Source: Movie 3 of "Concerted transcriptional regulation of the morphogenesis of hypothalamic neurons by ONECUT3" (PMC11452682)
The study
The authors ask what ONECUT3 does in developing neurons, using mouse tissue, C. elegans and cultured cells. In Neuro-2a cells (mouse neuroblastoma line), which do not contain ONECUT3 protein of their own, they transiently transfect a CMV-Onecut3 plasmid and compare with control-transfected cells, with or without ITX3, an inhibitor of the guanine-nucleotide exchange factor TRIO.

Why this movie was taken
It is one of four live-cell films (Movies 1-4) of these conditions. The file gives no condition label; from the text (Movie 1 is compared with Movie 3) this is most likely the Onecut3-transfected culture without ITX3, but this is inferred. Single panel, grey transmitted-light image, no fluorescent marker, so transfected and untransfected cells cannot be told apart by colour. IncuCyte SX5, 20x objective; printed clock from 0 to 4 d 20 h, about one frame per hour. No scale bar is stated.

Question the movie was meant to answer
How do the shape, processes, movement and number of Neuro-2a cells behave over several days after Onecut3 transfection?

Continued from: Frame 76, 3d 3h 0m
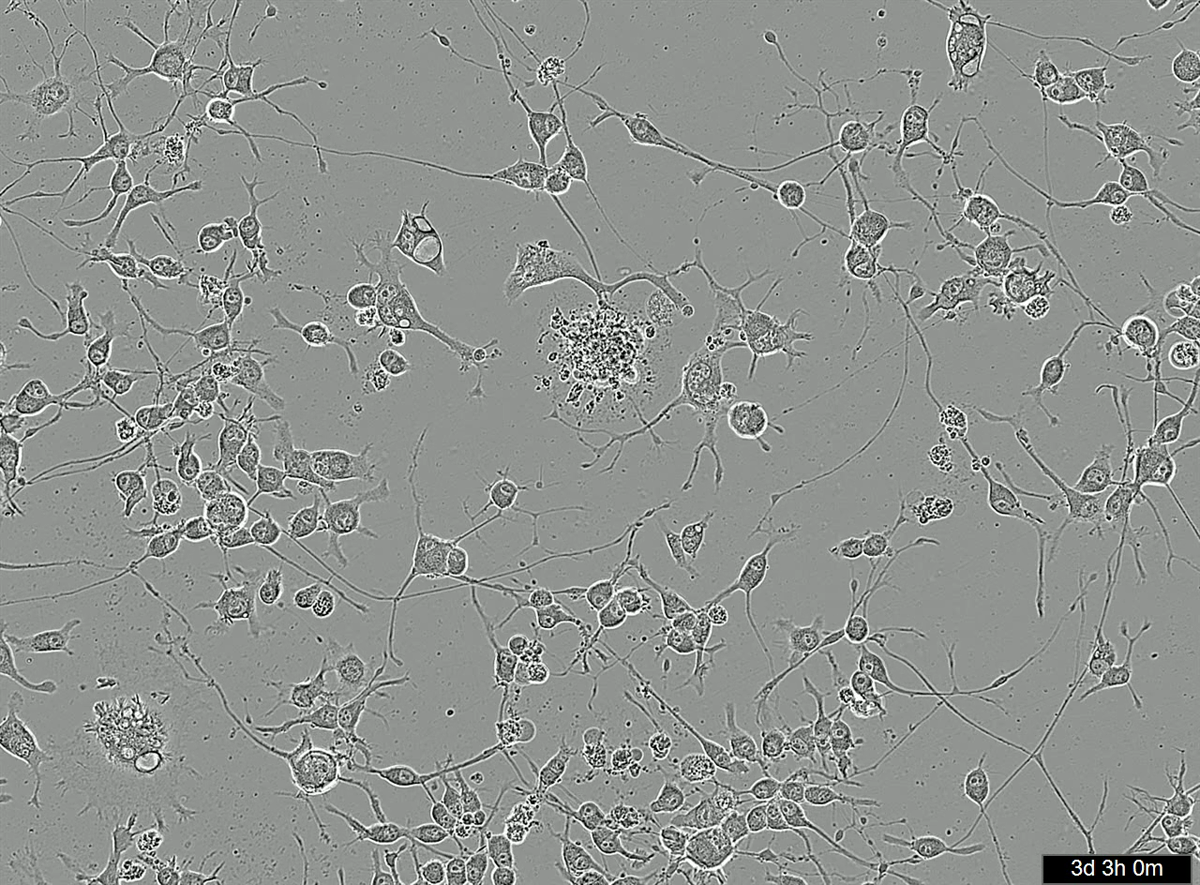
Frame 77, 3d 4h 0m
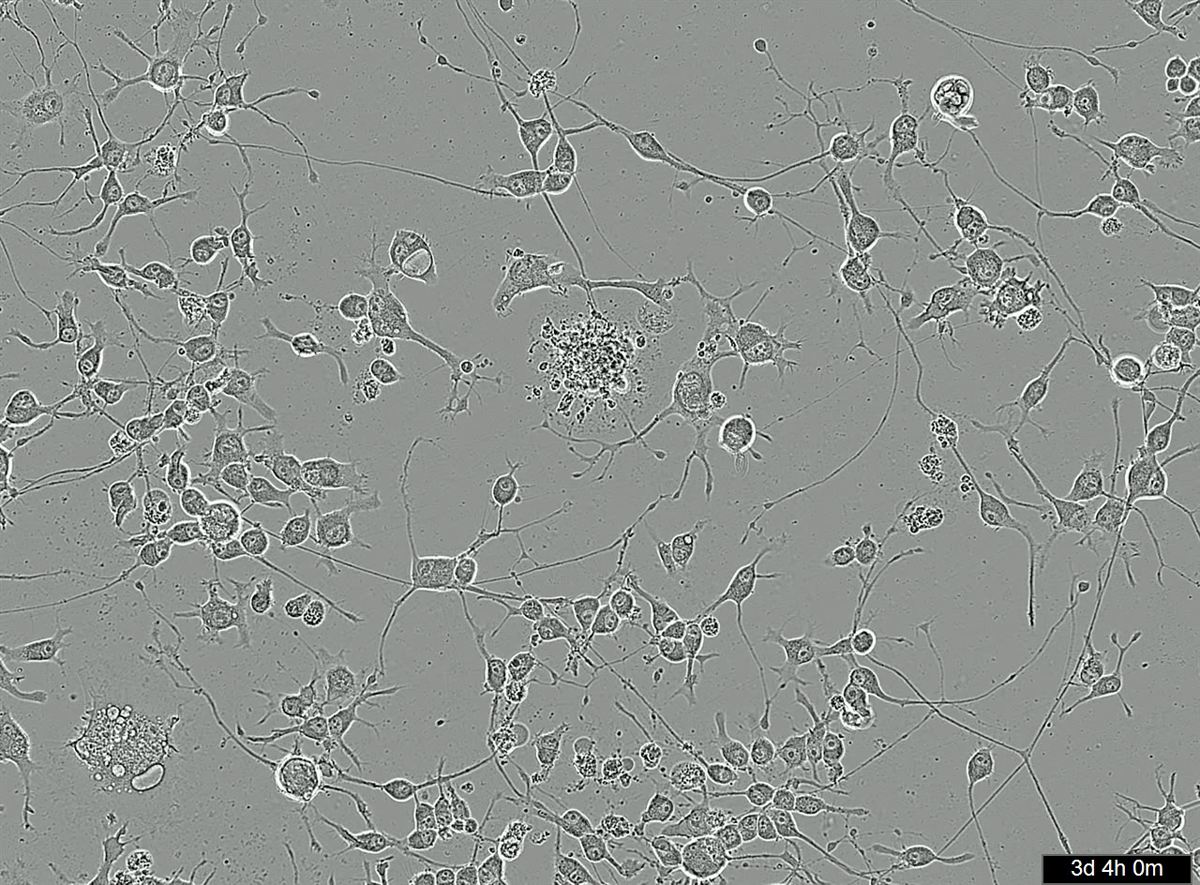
Large, probably polyploid cells are changing fastest, with different outcomes. A round cell at the upper-right edge is replaced within the hour by four small round bodies, probably a multipolar division driven by extra centrosomes, though fragmentation could look the same. The big elongated cell at the top right detaches into a tight sphere full of vacuoles; this is contraction under stress or a failing mitosis. The lower-left giant re-expands from its contracted, stranded state into a broader granular mass rimmed with clear vacuoles and short bristles, while its skirt nearly vanishes. Its cortex is intact, so unlike the first giant it is vacuolating without breaking up.

Somata keep sliding along neurites: the lower-right gap cell climbs about another body length, and the small cell near the spindle cell moves up its stalk, leaving its branches behind. The spindle cell's neurite connections hold. The left-cluster round cell and the one beside the dead giant remain undivided. The angular vacuolated cell rounds again around one dominant vacuole, so its recovery is not secure.

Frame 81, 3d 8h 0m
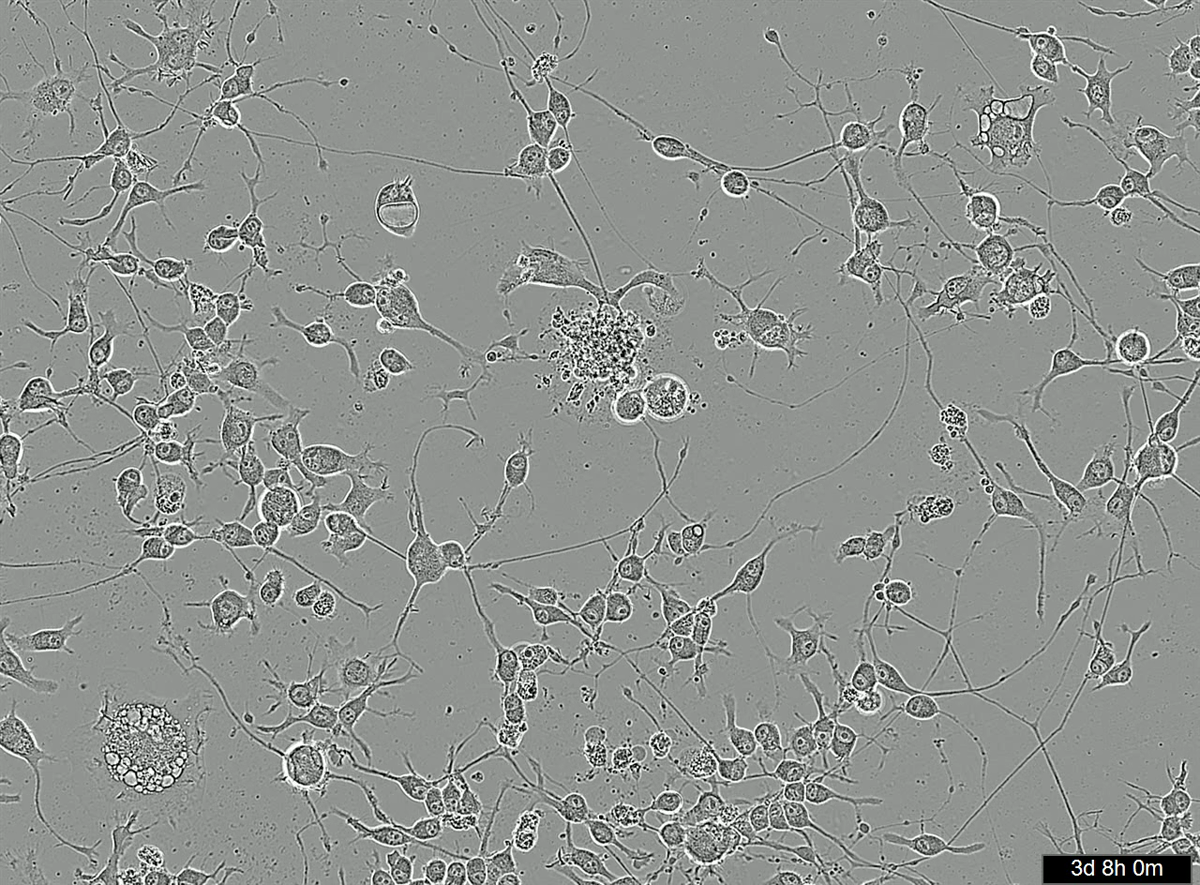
Big cells keep rounding up, but only some complete division. In the left cluster one spread cell rounds on fine anchoring fibres at 3d 7h and is a doublet by 3d 8h, a probable mitosis; the larger sphere beside it still has not split. In contrast, the vacuolated top-right sphere respreads by 3d 5h as apparently one cell, so its rounding was reversible contraction or failed mitosis. The round cell beside the dead giant also respreads undivided by 3d 5h; an hour later it and its big branched neighbour have both withdrawn their processes and rounded up together, so these two rounded bodies are probably neighbours rather than sisters. They come loose and settle against the debris, showing that even elaborate neurites remain disposable.

The lower-left giant's vacuoles enlarge until they pack the edge of a coherent body. Active Rac1 is enough to cause macropinocytic vacuolation in other tumour cells (PMC4329815), but general stress could do this too.

The lower-right gap soma barely moves until 3d 6h, then jumps to the neurite above by 3d 7h, a burst typical of soma translocation. The spindle cell's main links hold.

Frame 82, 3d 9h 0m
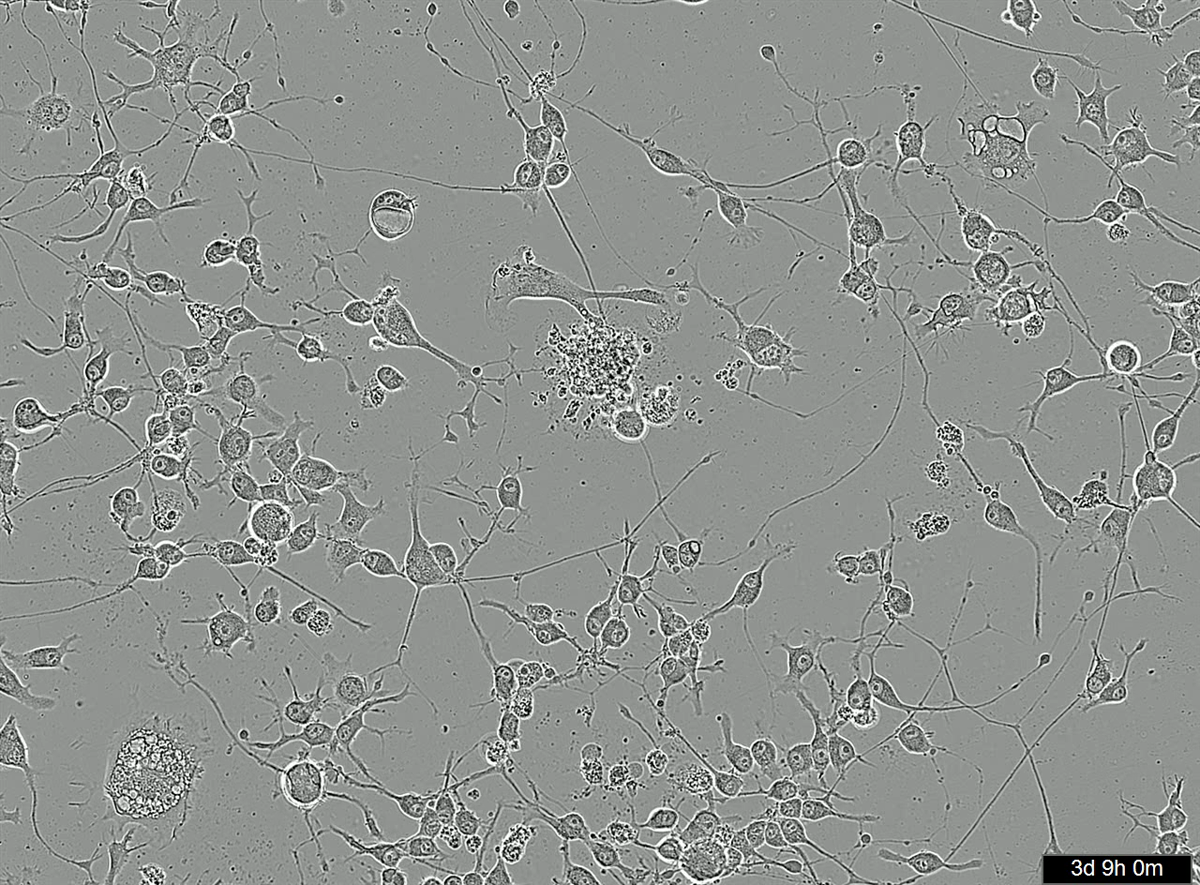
Cell fates separate sharply within this hour. In the left cluster, the recent doublet has respread as two adherent cells, supporting completed division, and one now lies along the process leading to the spindle cell, so it moved along an existing contact almost at once. The large sphere beside them stays round and undivided. Just below it, a smooth soma has become a knot of granular blebs while the neurite there remains, probably early apoptosis, in which caspases drive actomyosin blebbing of the soma before the neurite degenerates. The larger of the two rounded bodies beside the dead giant also turns granular and blebbed, so its detachment was probably the start of dying rather than of division.

The spindle cell's long curved upper process is reduced to a tapering stump with thin remnants, while its lower process holds; even a neurite kept since day 2 is not permanently stabilised. In contrast, two compact upper-central somata elongate along their neurite, and one opens a spiky, fan-like front, consistent with renewed actin-driven protrusion. The lower-left giant stays coherent and heavily vacuolated.

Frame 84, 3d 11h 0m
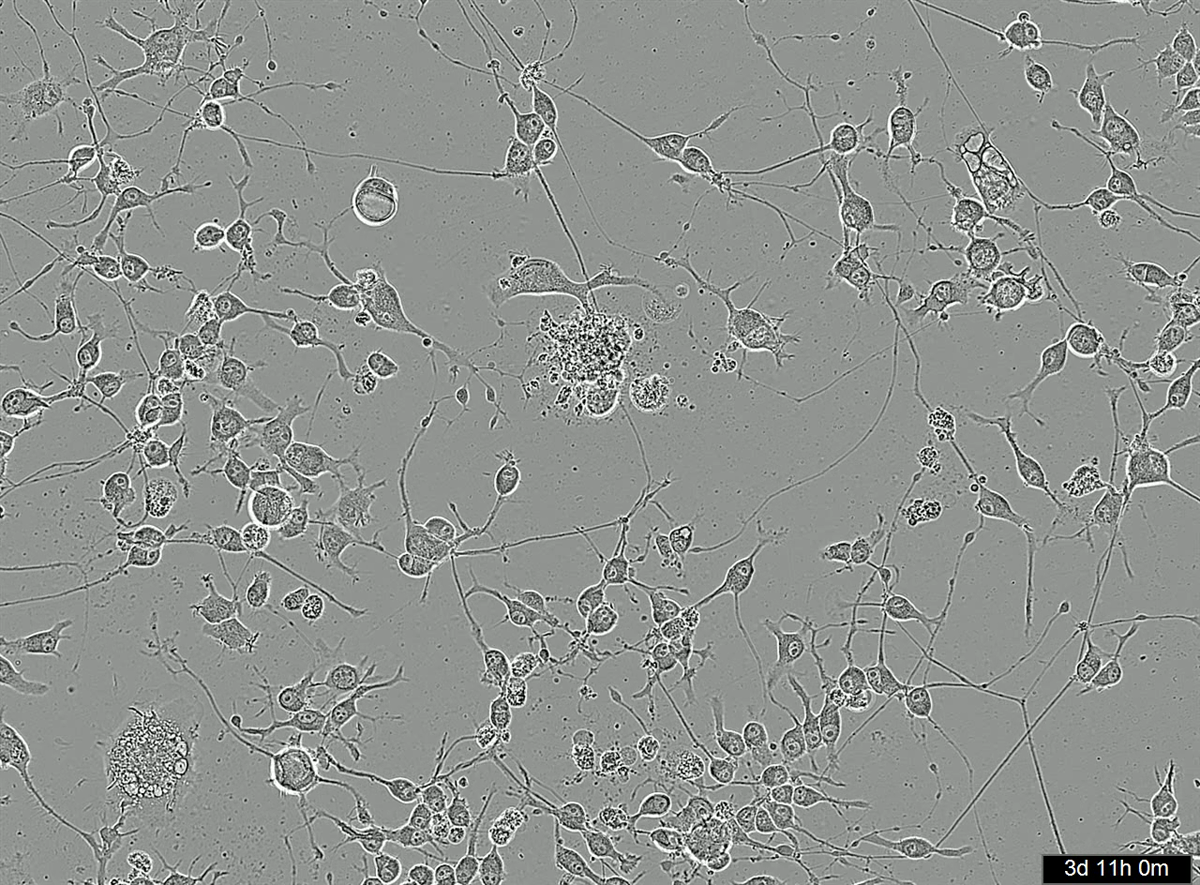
Cells still switch quickly between division, movement and neurite growth. Below the left cluster, a spread, spiky cell rounds up by 3d 10h and is two flattened cells an hour later, a probable mitosis that shows late-stage cells can still cycle. The large sphere nearby remains undivided, while the blebbed soma beneath it condenses into a granular ball as its neurite persists, strengthening the case for apoptosis.

The spindle cell reverses its polarity: its upper stump regrows within two hours into a long, curved process, while its lower process shortens and then all but disappears, so microtubule support has probably shifted between them. The probable daughter on its left-hand process reaches its soma by 3d 10h and stays, joining the soma that came from the lower cluster a day-part earlier.

The upper-central soma with the fan-like front pulls back against its neighbour, so that protrusion did not commit it to advance. The top-right vacuolated cell narrows but survives; the lower-left giant's central vacuoles become finer, suggesting partial shrinkage.

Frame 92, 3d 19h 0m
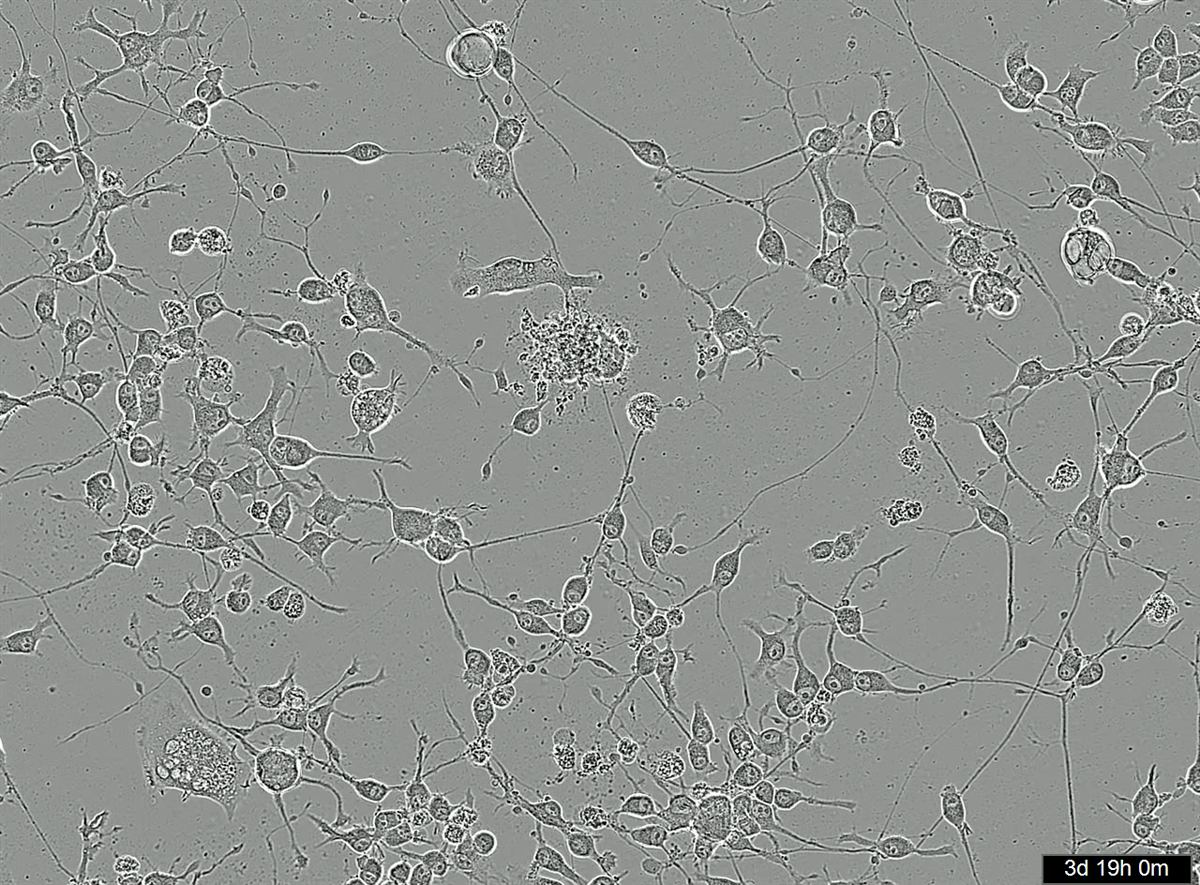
Prolonged rounding does not lock cells into division or death here. From about 3d 12h the large left-cluster sphere leaves its group, still apparently one cell, and by 3d 19h has spiky processes. This fits mitotic exit without cytokinesis, though reversible contraction could look the same. The lower-left giant moves toward its large neighbour and re-forms a broad skirt, so its actin machinery and adhesions still work despite the vacuoles. The top-right vacuolated cell respreads, then shifts right and rounds up by 3d 16h, its fate open. The cell with one dominant vacuole, left of the upper-central group, comes loose and lodges against that group by 3d 14h, suggesting lost adhesion.

Neurite polarity stays unstable. The spindle cell's regrown upper process thins to a beaded thread by 3d 14h while a second, straight process rises beside it; both are gone by 3d 16h. The soma rounds, then sends short processes toward the left cluster, so the earlier reversal was temporary. The small cell leaves its stalk in the last hour and ends beside the dead giant, trailing a process.

Retained neurites still carry traffic: between 3d 16h and 3d 19h an upper-central soma travels along the long neurite toward the upper-left group, covering about three body lengths in the last hour, consistent with soma translocation.

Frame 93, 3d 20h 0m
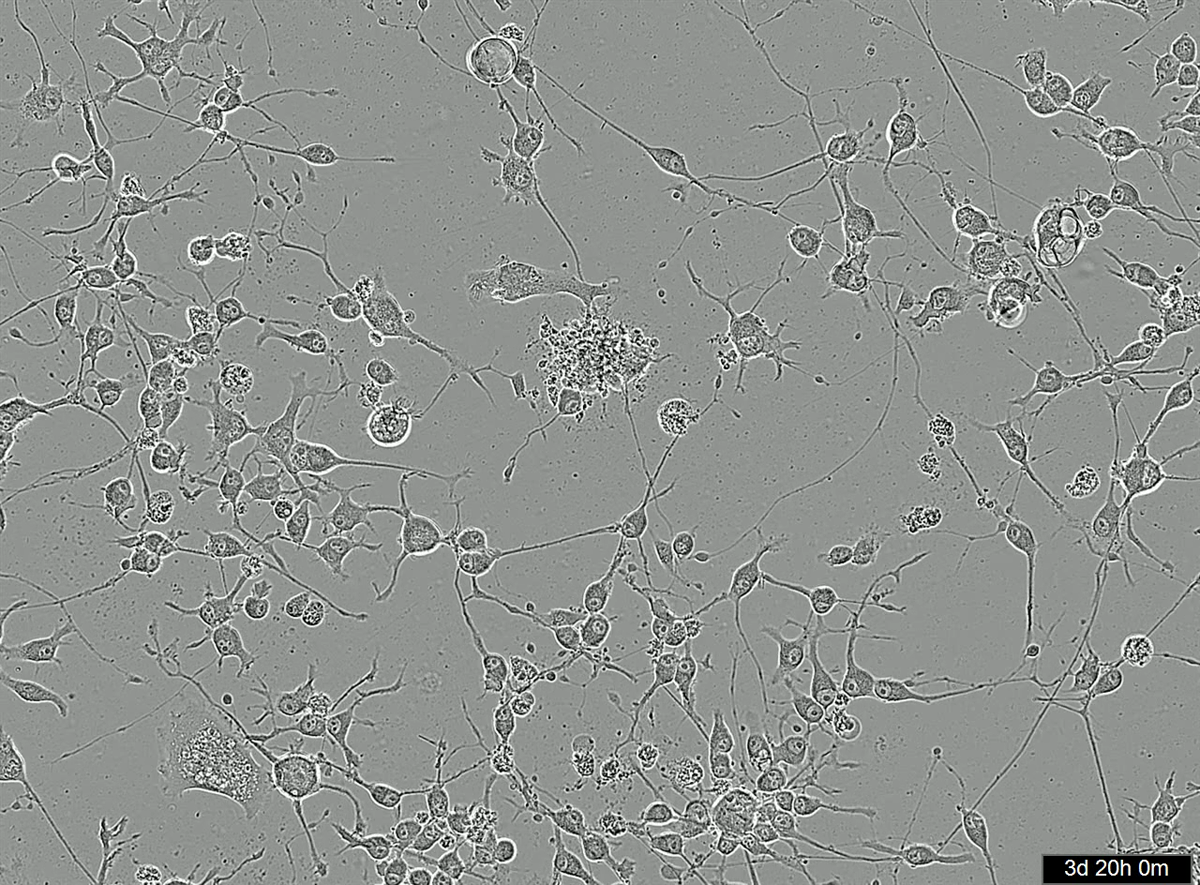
Somata keep using neurites as tracks, and this hour shows the cost: transport can dismantle a bridge. The upper-central soma travels about two more body lengths toward the upper-left group, and its trailing process comes free of the cells it left, breaking the link between groups. Rear adhesions probably release as actomyosin contracts. The small cell beside the dead giant moves into the debris, but its trailing tip stays nearly fixed, so that process stretches.

New contacts offset the loss. The two somata that had docked on the spindle cell, one from the lower cluster and one the probable daughter, pull away from it together along the rightward neurite, toward a small cell at a neurite junction. A formerly free neurite from the group below now reaches this pair.

The large cell that had regained spiky processes, probably the former left-cluster sphere, rounds up again, so its respreading was temporary. The lower-left giant stays spread while its coarse vacuoles largely give way to fine granules, supporting recovery. The top-right vacuolated cell moves back toward its neighbours, with large vacuoles intact.

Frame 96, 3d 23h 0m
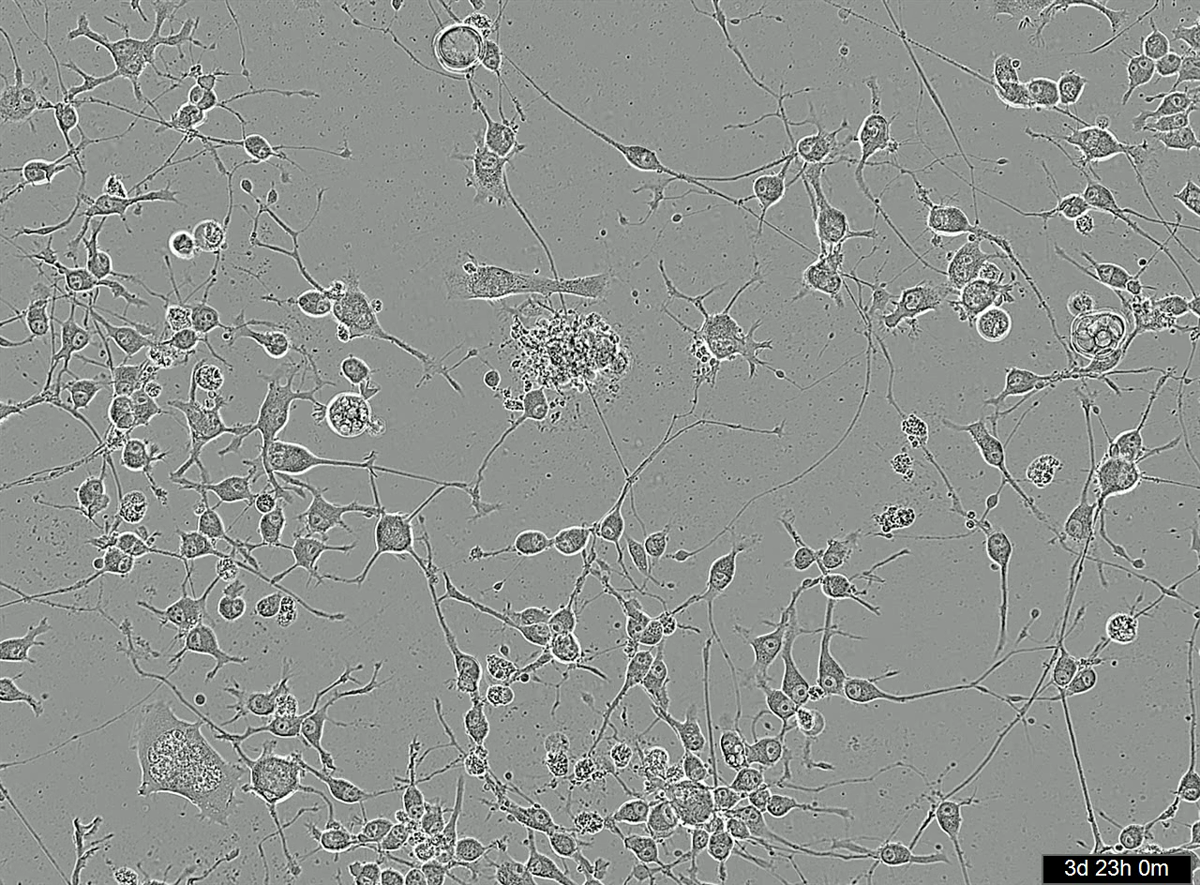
Soma transport again costs the network a bridge while new neurite growth makes others. The pair moves along the neurite from the spindle cell toward the junction cell, first lining up in single file; by 3d 23h its frayed rear end is free of the spindle cell. That rupture fits rear adhesions yielding to actomyosin contraction. The spindle cell keeps its downward connection.

Nearby, a left-cluster cell's long process advances by 3d 21h to the trailing tip of the small cell beside the dead giant. That contact holds for two hours, and in the last hour the spindle cell sends a thin process to the same spot, perhaps guided by adhesion. The junction cell's rightward upper process also lengthens and, in the last hour, forks near the spiky cell beside the dead giant.

The re-rounded sphere pushes out a fan by 3d 22h, then largely withdraws it as its granular interior becomes coarsely vacuolated. It remains undivided, probably stressed. The top-right vacuolated cell moves abruptly down its group after 3d 21h, suggesting weak adhesion. The lower-left giant stays spread.

